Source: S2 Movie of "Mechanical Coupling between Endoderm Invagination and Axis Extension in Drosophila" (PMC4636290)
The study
The authors film Drosophila embryos during germband extension (GBE), when the main body axis lengthens. They track cells and measure changes in their apical shape, comparing wild type with mutants in which other gastrulation movements are blocked, to ask whether forces from outside the germband deform its cells.

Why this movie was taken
It is the example posterior view of a twist (twi) mutant embryo, which is defective for mesoderm invagination. Left panel: projected confocal z-stack of the ventral side, with cell junctions labelled by ubi-DE-cad-GFP (E-cadherin); the tail end is at the right. Right panel: outlines of tracked cells in grey, with mesoderm and mesectoderm cells excluded. The coloured mark in each analysed cell gives its rate of length change along the anteroposterior (AP) axis at that time, from blue (0) to red (0.06 proportion per minute). Images every 30 s at about 20.5 °C, 0 to 30 min of GBE. No scale bar.

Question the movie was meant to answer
When mesoderm invagination is defective, do germband cells near the posterior change length along the AP axis, and if so where and when?

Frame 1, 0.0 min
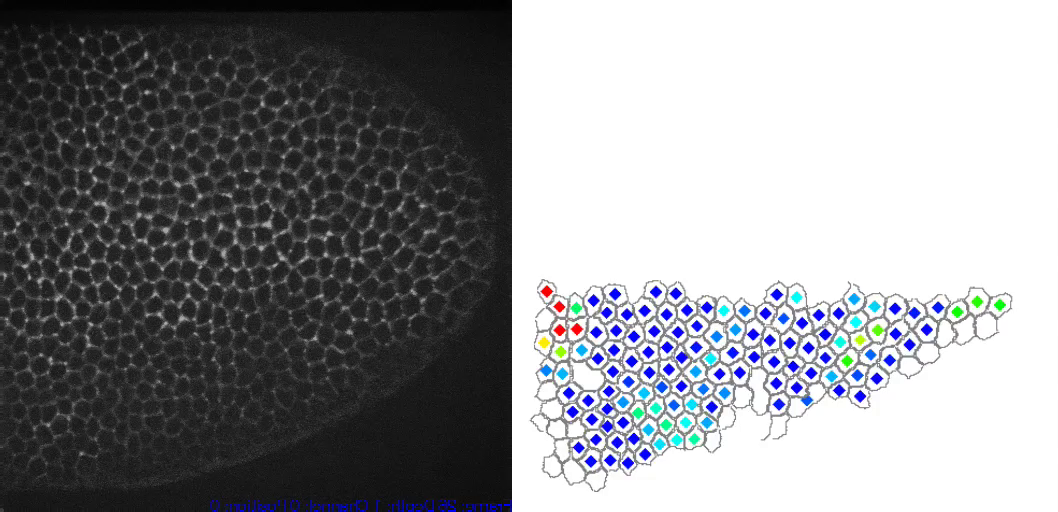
The ventral and lateral epithelium of this embryo is a single sheet of cells joined by E-cadherin junctions, about to lengthen along the head-tail axis. In wild type, the mesoderm constricts its apices and folds inward along the ventral midline, pulling the neighbouring ectoderm dorsoventrally. The germband then extends, largely because planar-polarised myosin II shrinks junctions between anterior and posterior neighbours and drives intercalation. Meanwhile the posterior midgut primordium, at the tail end, invaginates and could pull on the tissue from outside. Without Twist, mesoderm invagination fails, so any AP stretch that appears here cannot depend on a normal mesoderm fold. AP lengthening graded from the posterior would point to a pull from that end.

At the start of GBE, the sheet is continuous across the ventral midline with no furrow, so the presumptive mesoderm is still at the surface, as expected for the mutant. Most cells are compact polygons and no region is drawn out along AP; many tail-side cells are even slightly shorter along AP than across it (ratio about 0.8), which surface curvature may exaggerate. Most tracked ectoderm cells, all on one flank, show little or no AP lengthening. The fastest are a few at the anterior edge of the tracked region; moderate rates appear in a lateral patch and in scattered cells near the tail. There is not yet a coherent posterior gradient, and these isolated values may partly be tracking noise.

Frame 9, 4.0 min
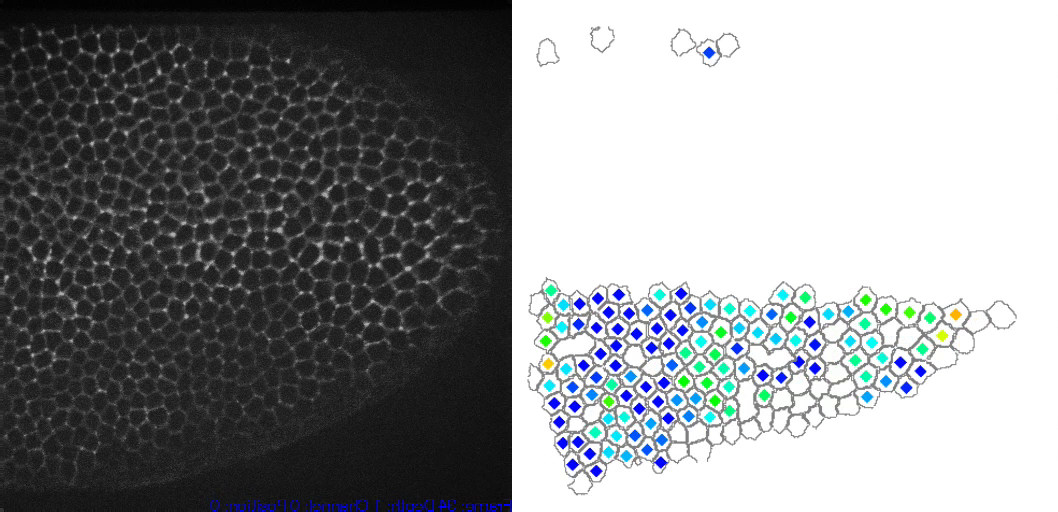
Cells near the tail now lengthen along AP while the mesoderm remains at the surface, so this early stretch does not require a normal mesoderm fold. By 1.5 min a group of posterior ectoderm cells lengthens at roughly 2-3% per minute, and moderate rates persist there to 4 min, peaking at the tail-most tracked cells around 3.5 min. Further forward, lengthening is patchy: one patch near the anterior of the tracked region fades after about 2 min, a mid-flank patch appears by 3.5-4 min, and many anterior cells stay near zero.

This rough posterior bias fits a pull from the tail end, probably from the posterior midgut primordium as it begins to invaginate, although that tissue is out of view. Local cell-shape fluctuations could explain the patches, and the extreme tail values rest on few cells at the curved edge. The fast anterior-edge cells at time zero had gone by 0.5 min, so they were probably tracking noise.

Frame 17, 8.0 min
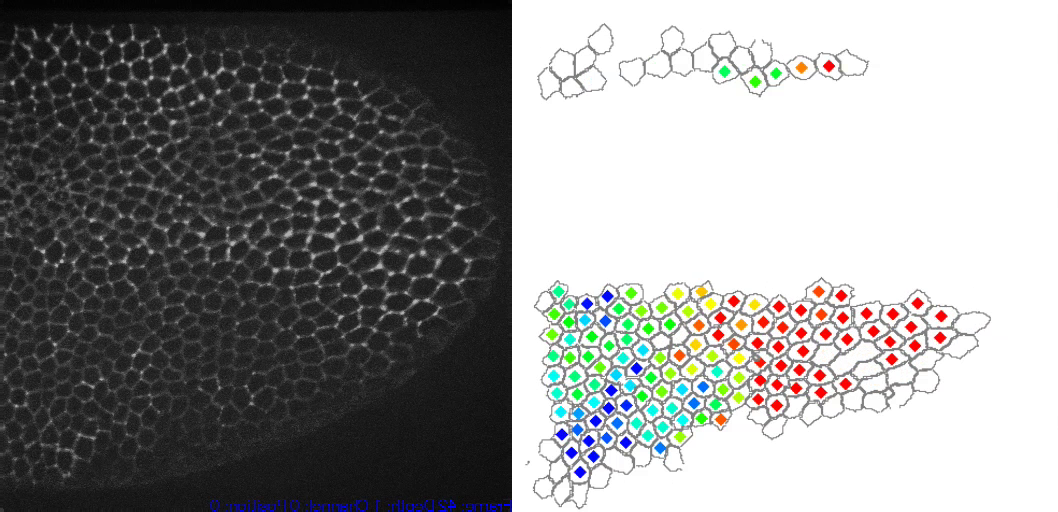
The posterior germband is now being stretched strongly along AP, in a coherent gradient from the tail. The tail-most tracked cells speed up first (4.5-5.5 min). Fast lengthening then spreads forward cell by cell, so that by 8 min most analysed cells in the posterior half reach or exceed 6% per minute, the top of the scale. Anterior to them, rates fall through an intermediate zone to low values. The few analysed cells on the opposite flank also lengthen fastest toward the tail, and posterior cells, including those along the midline, have become visibly AP-elongated.

This order fits a pull from the tail, probably by the invaginating posterior midgut, transmitted through E-cadherin junctions. Intercalation alone would tend to relax such elongation; intrinsic shape change timed from the tail remains possible. The stretch builds without a normal mesoderm furrow. The mid-flank patch noted at 4 min had largely faded by 6 min, so it was probably local fluctuation.

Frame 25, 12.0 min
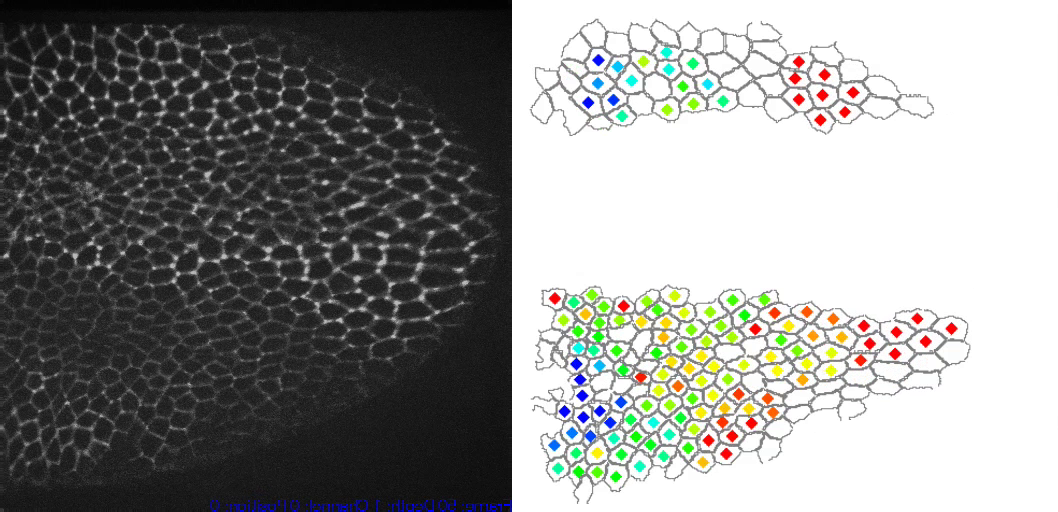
The posterior pull reaches its widest extent around 10-10.5 min, then the fastest stretching contracts back toward the tail. Up to that point, cells lengthening at about 6% per minute or more spread forward past the middle of the tracked flank, nearest the midline. From 11 min these medial mid-germband cells slow to roughly 5%, and to about 4% by 12 min, while tail-most cells stay at the top of the scale and cells further forward edge up from about 2% to nearly 3%. A slower rate is not shortening: the middle cells are still elongating.

On the opposite flank, a posterior cluster reaches the maximum by 10.5 min and stays there, while cells ahead of it lengthen slowly, so the gradient is bilateral. Posterior cells are now plainly drawn out, almost twice as long along AP as across it on the main flank. No mesoderm furrow has formed, but the flanks have closed in on the midline strip, which is about 10-17% narrower than at 8 min.

In these four minutes the lengthening of cells accounts for nearly all the lengthening of the main-flank tissue, roughly 6% per minute. The first few AP neighbours there now separate and new contacts form across them, so intercalation is just beginning. The mid-region slowing could reflect that, elastic resistance building up in the cells, or a weakening pull; these frames cannot separate them. A few fast lateral cells at 12 min lie at the curved tissue edge and are less certain.

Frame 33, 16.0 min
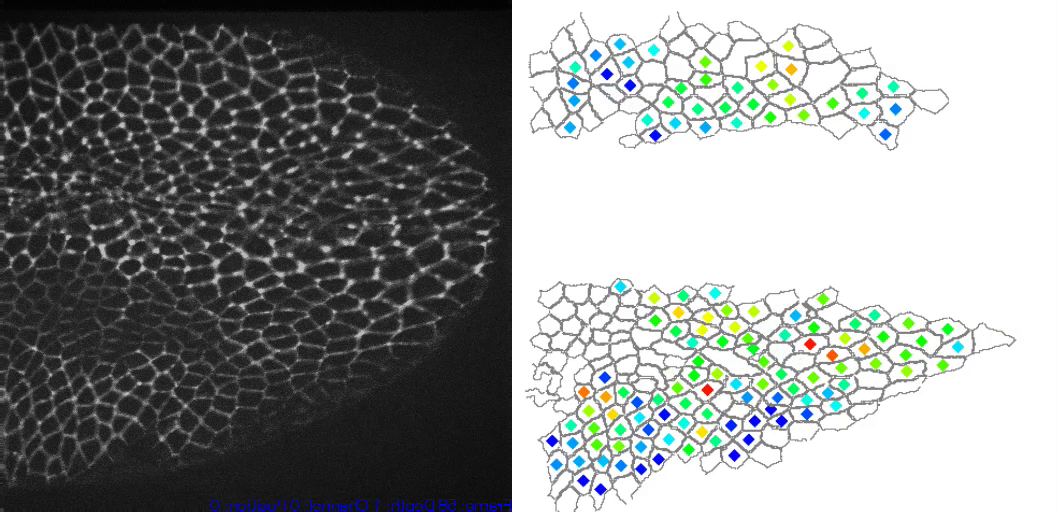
The posterior stretch is now subsiding: tail cells are still lengthening along AP, but the steep gradient has largely collapsed. Posterior cells on the less-covered flank drop first, from at or near 6% per minute at 12.5 min to about 3-4% by 13.5 min and roughly 1-3% at the tail by 16 min. On the main flank the tail-most cells stay fast until about 14.5 min, then slow to around 3%. Lateral posterior cells fall to the bottom of the scale, which cannot distinguish zero change from shortening. Fast patches in mid-germband are brief and shift position, so they are probably local fluctuations.

Intercalation is now visible on the main flank: pairs of AP neighbours separate at about ten places while cells on either side meet between them. The tissue there lengthens at nearly 5% per minute while its cells lengthen at about 3.5%, so neighbour exchange probably supplies the rest.

Posterior cells remain drawn out along AP, about twice as long as wide near the tail, and the tissue still advances tailward, so the accumulated strain has not been visibly released. Probably the pull is weakening as intercalation takes over more of the extension; rising elastic resistance is also possible. The mesoderm remains at the surface without a clear furrow, though its visible strip is now about a fifth to a quarter narrower than at 8 min.

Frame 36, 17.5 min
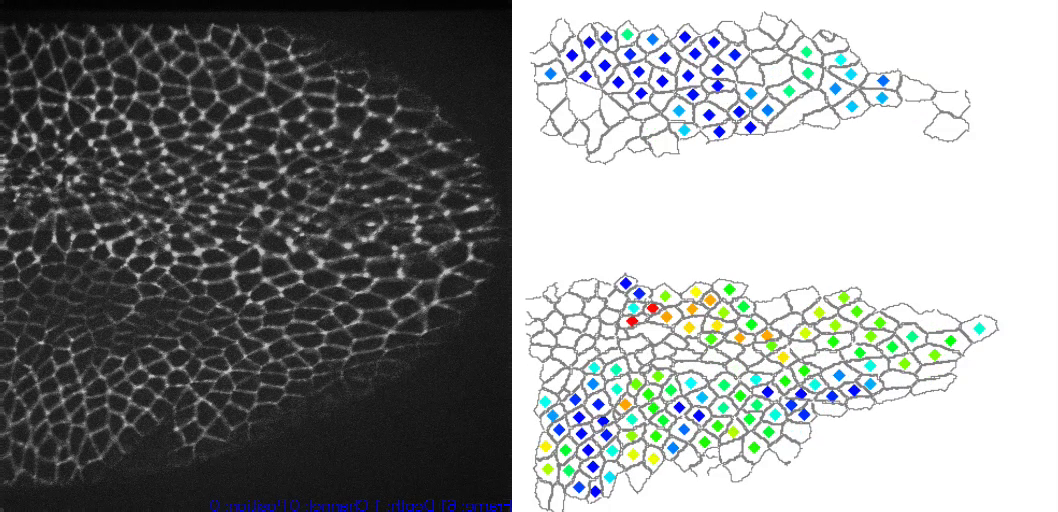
The posterior stretch keeps winding down, but unevenly, with the less-covered flank nearly finished. There, mid-germband cells fall from about 2-4% per minute at 16 min to the bottom of the scale by 17.5 min. The drop starts anteriorly and spreads tailward, leaving only tail cells at roughly 1-2.5%, so a shallow posterior bias survives. Values at the floor could mean either arrest or shortening.

On the main flank, cells nearest the midline still lengthen at about 3-4%, some faster, while a lateral posterior band stays near zero. Rates now differ more from midline to lateral side than from head to tail. This may reflect uneven transmission of a weakening pull, local intercalation or tissue curvature. Tail-cell rates dip and recover within a minute, so no renewed pull is evident, and the fastest anterior-medial cells border poorly tracked tissue.

Posterior cells stay AP-elongated, showing no obvious relaxation, and the mesoderm remains at the surface without a clear furrow.

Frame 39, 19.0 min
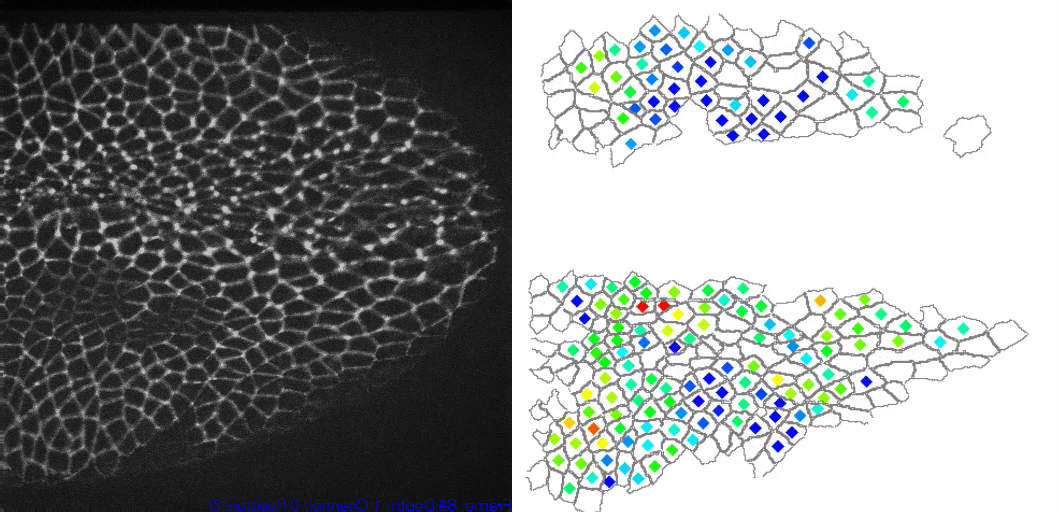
The tail-to-head gradient of stretch is now essentially gone, and the remaining AP lengthening is spread in patches along the germband. On the less-covered flank, the shallow tail bias drops to the floor at 18 min and only partly returns, at about 2-3% per minute. Meanwhile its anterior cells rise from near zero to about 2-4%, matching or exceeding the tail, with a near-zero zone between them.

On the main flank, anterior lateral cells also speed up to about 3-4%, while a lateral posterior band stays near zero. Medial posterior cells rise briefly at 18.5 min, then return to about 3%, so this is not a renewed pull.

A single pull from the tail does not readily explain this pattern. More AP neighbours separate on the main flank, where the tissue lengthens at about 4% per minute, roughly twice as fast as its cells do, so intercalation probably supplies much of the extension now. Local contractility may drive the patches, and tailward flow brings different cells into the anterior region. Medial posterior and midline cells remain strongly AP-elongated, but lateral posterior cells have begun to lose that shape, from nearly twice as long as wide at 12 min to about 1.4 times. No clear mesoderm furrow has formed.

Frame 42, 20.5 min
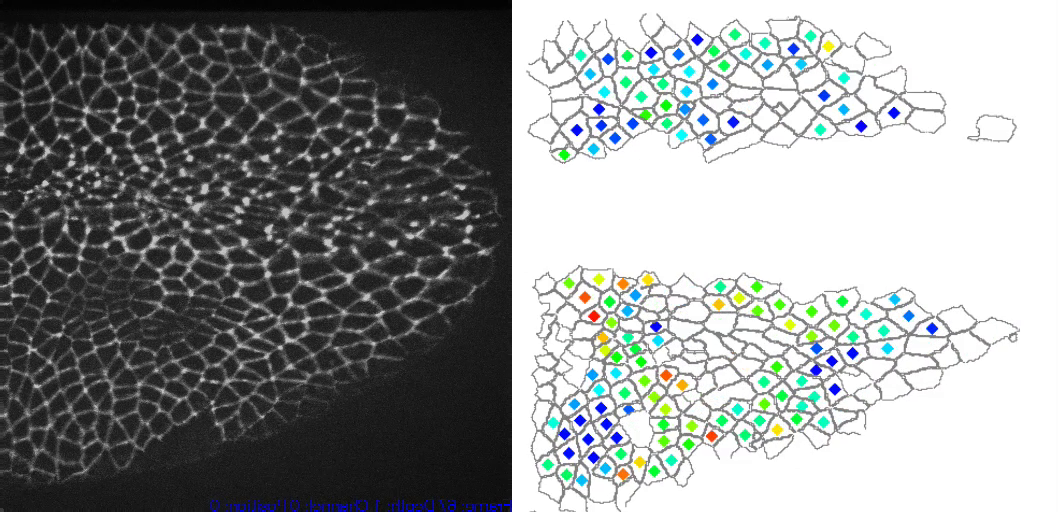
The posterior-led stretch has now ended as an organised pattern: the tail cells are among the slowest, and lengthening elsewhere is local. On the less-covered flank, tail cells fall from about 2-3% per minute to near zero by 19.5 min and stay low. On the main flank they hold at roughly 2-3% until 20 min, then the tail-most drop to about 1% or less.

The lateral posterior band, near zero at 19 min, briefly reaches the top of the scale at 20 min and returns to about 2-3%. This weakens the earlier midline-to-lateral contrast as a lasting pattern. Meanwhile, anterior lateral cells lose their fast rates, leaving a near-zero cluster, while an anterior-medial patch stays fast beside poorly tracked tissue.

Such quick reversals probably reflect local contractility, neighbour exchange, which continues in scattered places, and tracking error rather than a renewed pull. The tail-most and midline cells remain drawn out along AP, but cells just ahead of the tail are easing, from almost twice as long as wide to about 1.6 times medially and 1.4 times laterally. They widen across the axis rather than snapping back along it, so the end of stretching has not brought visible recoil. There is still no clear mesoderm furrow.

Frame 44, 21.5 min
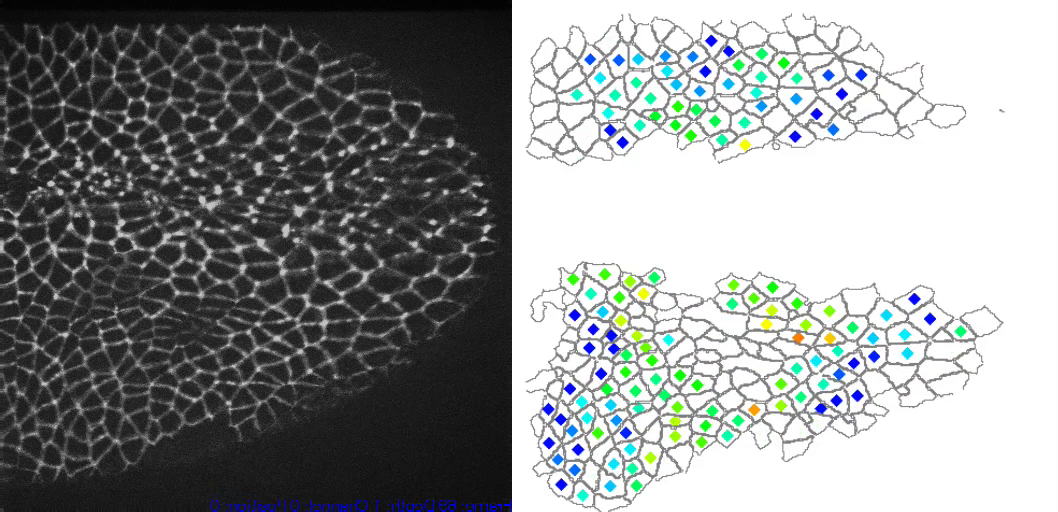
The posterior germband remains in the late, unorganised phase, with cells changing length locally and no sustained pull from the tail. On the less-covered flank, a posterior group rises to about 3-5% per minute at 21 min, but its tail-most analysed cell stays at the floor, and by 21.5 min most analysed posterior cells are near zero. Unlike the early stretch, this pulse neither builds at the tail nor spreads forward.

On the main flank, the fast anterior-medial patch at 20.5 min slows to roughly 2-4%. A separate medial patch further back briefly reaches the top of the scale at 21 min, then mostly returns to 3-4%, while many tail and lateral posterior cells stay low. Pulsed contractility or neighbour exchange could produce such reversals, but tracking error is also likely, as this patch borders cells without rate measurements.

The main-flank tail cells now change shape in a different way: they widen across the axis, quickly, with little AP lengthening, so their drawn-out form fades from about 2 to 1.6 times as long as wide while their apical area grows. Apical expansion or a sideways pull could do this. Midline cells stay AP-elongated. A small dark pit opens in the midline strip at the anterior edge of the view, where junctions leave the projection; it may be a local dip of mesoderm, but no continuous furrow has formed.

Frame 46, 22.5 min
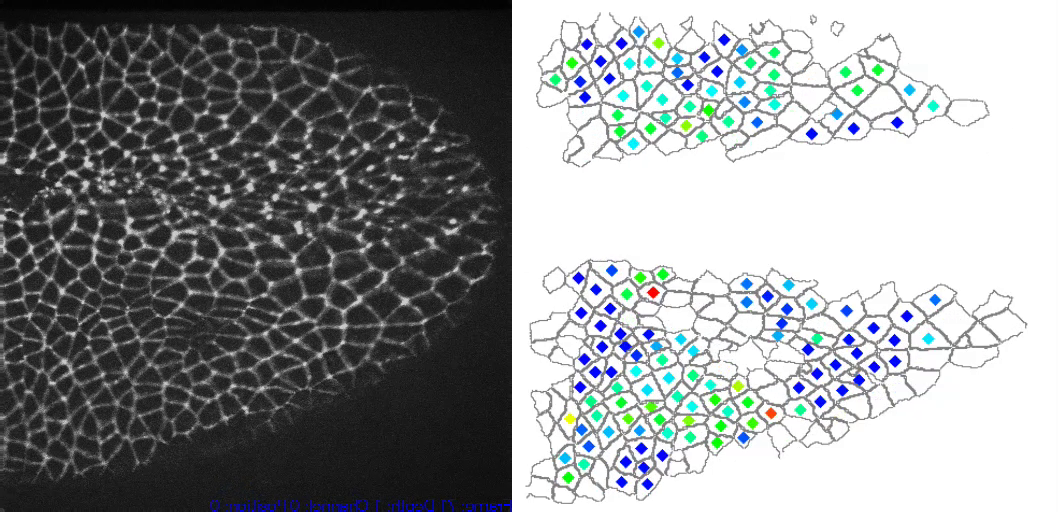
The posterior germband on the main flank has now almost stopped lengthening along AP, so the cells that led the early stretch are among the slowest in the tissue. The medial posterior patch falls from about 3-4% per minute at 21.5 min, through mixed low-to-moderate rates, to about 1% or less by 22.5 min, and most analysed cells between it and the tail reach the floor. Many anterior-medial cells are there too. Lengthening of about 2-3.5% persists mainly in a mid-flank lateral band.

The less-covered flank does not stop in step: its lateral posterior cells rise to about 3% while medial ones stay low. This mismatch argues against a renewed shared pull and fits local contractility or intercalation, though few cells contribute. Floor values may hide some AP shortening, but the E-cadherin outlines show no abrupt recoil. Instead the main-flank tail cells keep widening across the axis and are now broad polygons, only about 1.3 times as long as wide. Midline posterior cells and the medial cells just ahead of the tail remain drawn out. Apart from the pit at the anterior end of the midline strip, no mesoderm furrow has formed.

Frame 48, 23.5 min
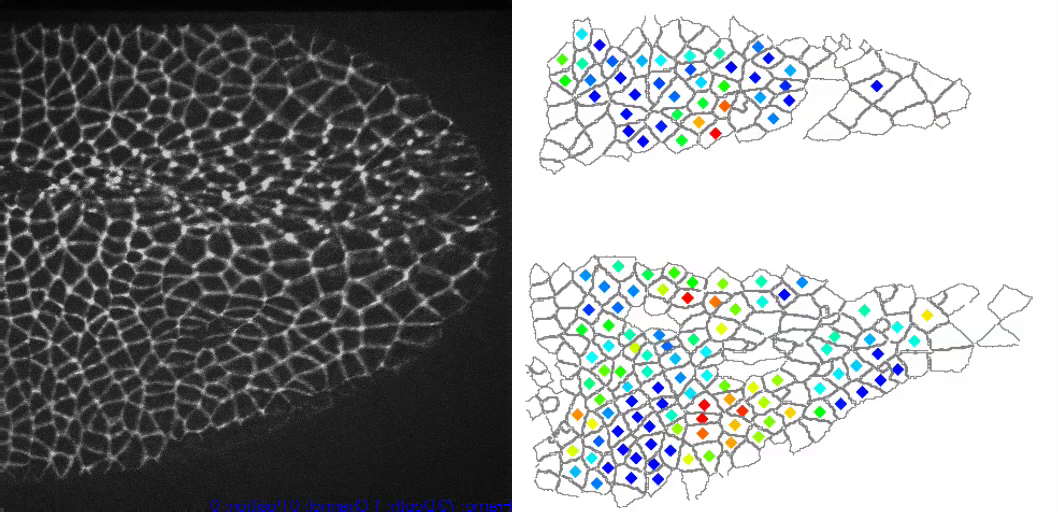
The germband remains in its local, unorganised phase, with the strongest AP lengthening in mid-germband rather than at the tail. On the main flank, a few mid-flank lateral cells reach about 5-6% per minute at 23 min. By 23.5 min a larger cluster is at 4-6%, with moderately fast cells behind it, while cells just anterior stay near the floor. Such abrupt differences between neighbours fit local contractility or cell rearrangement better than a smooth pull from the posterior end, though some tracking error is likely; AP neighbours do separate at a few places on this flank.

The near-stop on the main flank is only a pause: several tail-most cells recover to about 1-2.7% by 23 min, and some medial cells just ahead of them to about 1-2% by 23.5 min, though others stay at the floor. On the less-covered flank, tail cells drop to the floor by 23 min; only one is still analysed at 23.5 min. A small medial patch ahead speeds up while most of its neighbours slow.

The main-flank tail cells stay broad, while the midline cells and a medial group ahead of the tail keep an AP-drawn shape. There is no visible recoil and no mesoderm furrow beyond the anterior pit.

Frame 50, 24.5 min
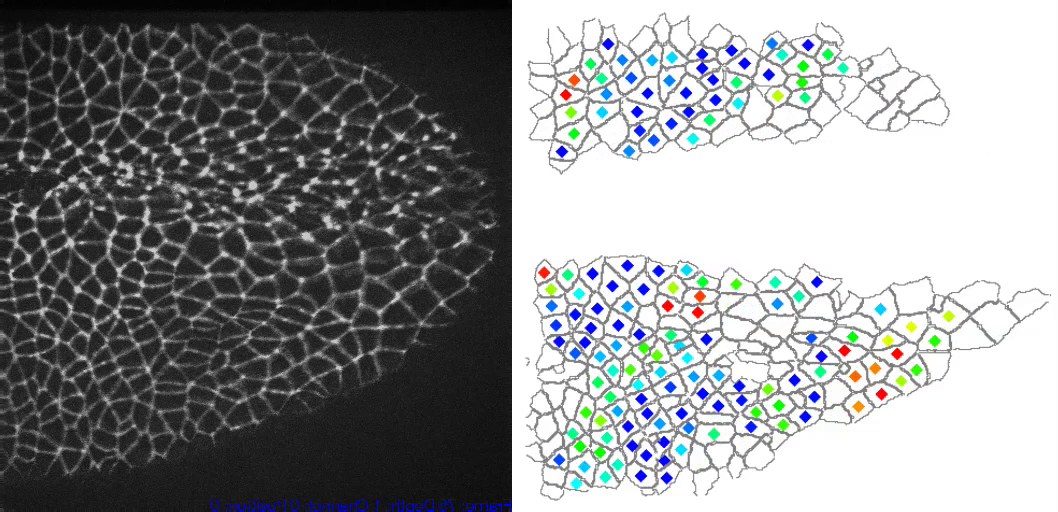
The tail cells on the main flank have sped up again. Several were at the floor at 23.5 min; by 24 min a few lengthen at about 3-6% per minute, and by 24.5 min they form a cluster mostly at 3-6%. Meanwhile the fast mid-flank lateral cluster slows to about 3-4% and then to mixed rates between the floor and 3%. Anterior-medial cells also fall mostly to the floor, apart from a small fast patch.

On the less-covered flank, posterior cells reach roughly 2-4%, although several were not measured at 24 min. A weak renewed pull is therefore possible, but low rates just ahead of the main-flank cluster mean it has not spread forward as the early stretch did. Local contractility, rearrangement or error at the curved edge could also explain it.

This brief lengthening does not restore the drawn-out form at the tail: the cells there stay broad, about 1.3 times as long as wide, and the clearly AP-drawn shapes are at the midline and in a medial group just ahead. The midline strip is about a third to a half narrower than at 8 min and crowded with bright E-cadherin spots, but the pit at its anterior end is the only sign of inward folding.

